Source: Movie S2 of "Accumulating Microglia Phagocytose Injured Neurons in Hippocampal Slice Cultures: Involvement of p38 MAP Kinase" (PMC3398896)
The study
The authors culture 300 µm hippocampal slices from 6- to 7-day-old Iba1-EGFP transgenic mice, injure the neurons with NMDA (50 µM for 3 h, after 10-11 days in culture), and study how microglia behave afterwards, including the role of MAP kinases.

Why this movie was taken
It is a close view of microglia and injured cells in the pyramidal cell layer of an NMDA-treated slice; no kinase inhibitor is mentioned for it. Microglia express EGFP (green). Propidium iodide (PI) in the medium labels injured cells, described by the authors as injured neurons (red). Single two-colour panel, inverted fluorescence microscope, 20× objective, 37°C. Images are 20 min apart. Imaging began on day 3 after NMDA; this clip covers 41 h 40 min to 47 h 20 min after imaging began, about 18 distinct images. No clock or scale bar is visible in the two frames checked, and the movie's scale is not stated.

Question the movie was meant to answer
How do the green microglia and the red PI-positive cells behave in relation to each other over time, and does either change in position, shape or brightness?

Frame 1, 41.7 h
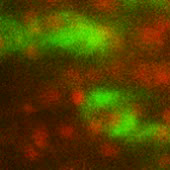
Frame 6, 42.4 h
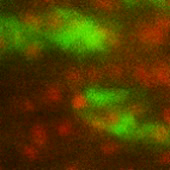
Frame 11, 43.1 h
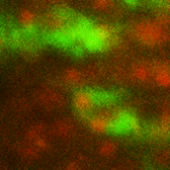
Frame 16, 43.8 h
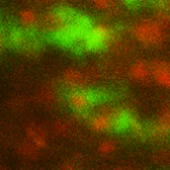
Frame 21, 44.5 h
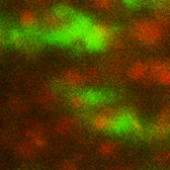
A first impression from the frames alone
A corpse passes from the front to the rear of a microglial body, then loses its PI. Frames: the corpse starts outside the cell's edge and is overlapped by EGFP by about 43.1 h. It lies under the middle of the cell at 45.2 h and at the trailing side by 45.9 h. No distinct PI core remains from about 46.3 h. Neighbouring corpses do not share the path or the loss. Knowledge: phagosomes can be carried through the cell, and acidification and nuclease digestion can remove nucleic-acid dye signal. Inference: the cell engulfed the corpse, advanced past it and degraded it. The final fade takes only about an hour after the signal had been strong under bright EGFP. That suggests a late switch, such as phagosome maturation, rather than steady decay from first contact. Widefield overlap and depth movement are not excluded.

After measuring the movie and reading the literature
Dead cell fades while a microglia overlaps it
In one filmed case, a brain immune cell slides across a dead neuron, whose red death stain then vanishes within about an hour, an event the authors already show, although digestion inside the cell is not proven.

What cannot be shown comes first. These single-plane widefield images cannot tell a corpse inside a microglia from one above or below it. They contain no lysosome or pH signal, and my screen for other front-to-rear passages missed the visible case. The claim below is therefore 1 corpse, 1 microglia, 1 slice.

Seen: the compact PI-positive corpse starts 25 px left of the bright EGFP body, is inside the outline by about 43:00-43:20, under the middle at 45:20, 10 px behind at 46:00, and undetectable from 46:20. Two thirds of this passage is the body mass moving left and one third is the corpse moving right. Movie S2 is a crop of Movie S1, so earlier and later images could be checked. EGFP reaches the corpse at about 39:40. When the microglia leaves at about 50:40 the original place is empty, so EGFP was not simply masking it. A transient red spot 5-6 px away some 11 hours after the loss is unexplained.

Timing: total signal dips to about 60% at 44:40, recovers to about 95% at 45:20, and is gone by 46:20. The first reader's late, roughly one-hour loss is right as description. The dip and recovery, however, suggest depth movement, or a second corpse replacing the first, and make a maturation switch only one possibility. A small focus change at 42:40-43:00 also altered several neighbours.

Elsewhere in this slice, 24 of 41 vanishing bright spots were under EGFP, against 10.9 expected. That supports a link between microglia and PI loss. Equally, 88 of 127 bright spots with at least 12 images under EGFP lasted to near the end and only 29 vanished, so overlap is not sufficient. The lower corpse is one visible example: about ten hours beside or under EGFP (39:40-49:40), still bright when the cells have gone. It carried less EGFP than the target did at loss, so it may never have been engulfed.

The paper already marks this very corpse and microglia in Figure 4 and gives disappearance between 46:00 and 46:20. Figures 5-7 support microglia-dependent PI loss across slices. Phagosome transport and aborted engulfment are described in zebrafish microglia. Only the relative path and the reversible dip remain unreported in the passages read, and they are n = 1. Engulfment is the best reading (about 65%, inferred); acidification and nuclease digestion are untested. Low interest.

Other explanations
(1) Corpse moves out of focus or is carried away, not digested: about 25%. For: reversible dip at 44:40, later unidentified spot nearby. Against: final spot narrows, and the radius-15 sum falls to nothing; a move far out of focus is not excluded.
(2) Two corpses, one replacing the other at 44:40-45:00: about 15%, overlaps the others. For: peak moves about 8 px and brightens within one interval. Against: only one peak is visible at a time; at 44:40 it is broad and spans both places, at 45:00 the old place is at background.
(3) EGFP masking or display: under 5%. Against: checks. The lower corpse had somewhat less EGFP on it (maximum 77 in S1, against 82-91 at the target when lost), so it is not a perfect control.
(4) Bleaching or field-wide focus for the final loss: under 5%, neighbours persist.
(5) PI loss unrelated to microglia: about 5%; 17 of 41 losses lacked local EGFP.

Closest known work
PMC3398896 (source; passages and Figures 1, 3-7 opened): same corpse, cell and loss time. Left over: relative path and dip, n = 1.
PMC9674339 (passages opened), nearest other paper: zebrafish microglial phagosomes are transported from branch tip to cell body, and nearly 40% of phagocytic cups abort. Differs in species, membrane labelling and timescale; it already covers the ideas of cargo transport and failed engulfment.
PMC4553390 (passages opened): zebrafish spinal microglia engulf ablated neurons in about 27 min.
Petersen and Dailey, cited by the source as similar: not found by search, not opened.
PMC3485219, PMC2752799 (search openings only): phagosome maturation and acidic DNase digestion.

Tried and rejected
My first draft rejected late loss because amplitude halves by 44:40; the aperture sum recovered to about 95% at 45:20, so that rejection is withdrawn. EGFP masking and bleed-through rejected. Tight linking gave broken tracks; looser linking was used, still with errors: of the 7 highest-EGFP candidates viewed, one track swapped spots, one looked like EGFP bleed, one was unclear, one was the target and 3 looked like real fading. Fits of lower and bottom corpses often hit the width bound, so S1 contrast was used. The front-to-rear screen failed on the known case.

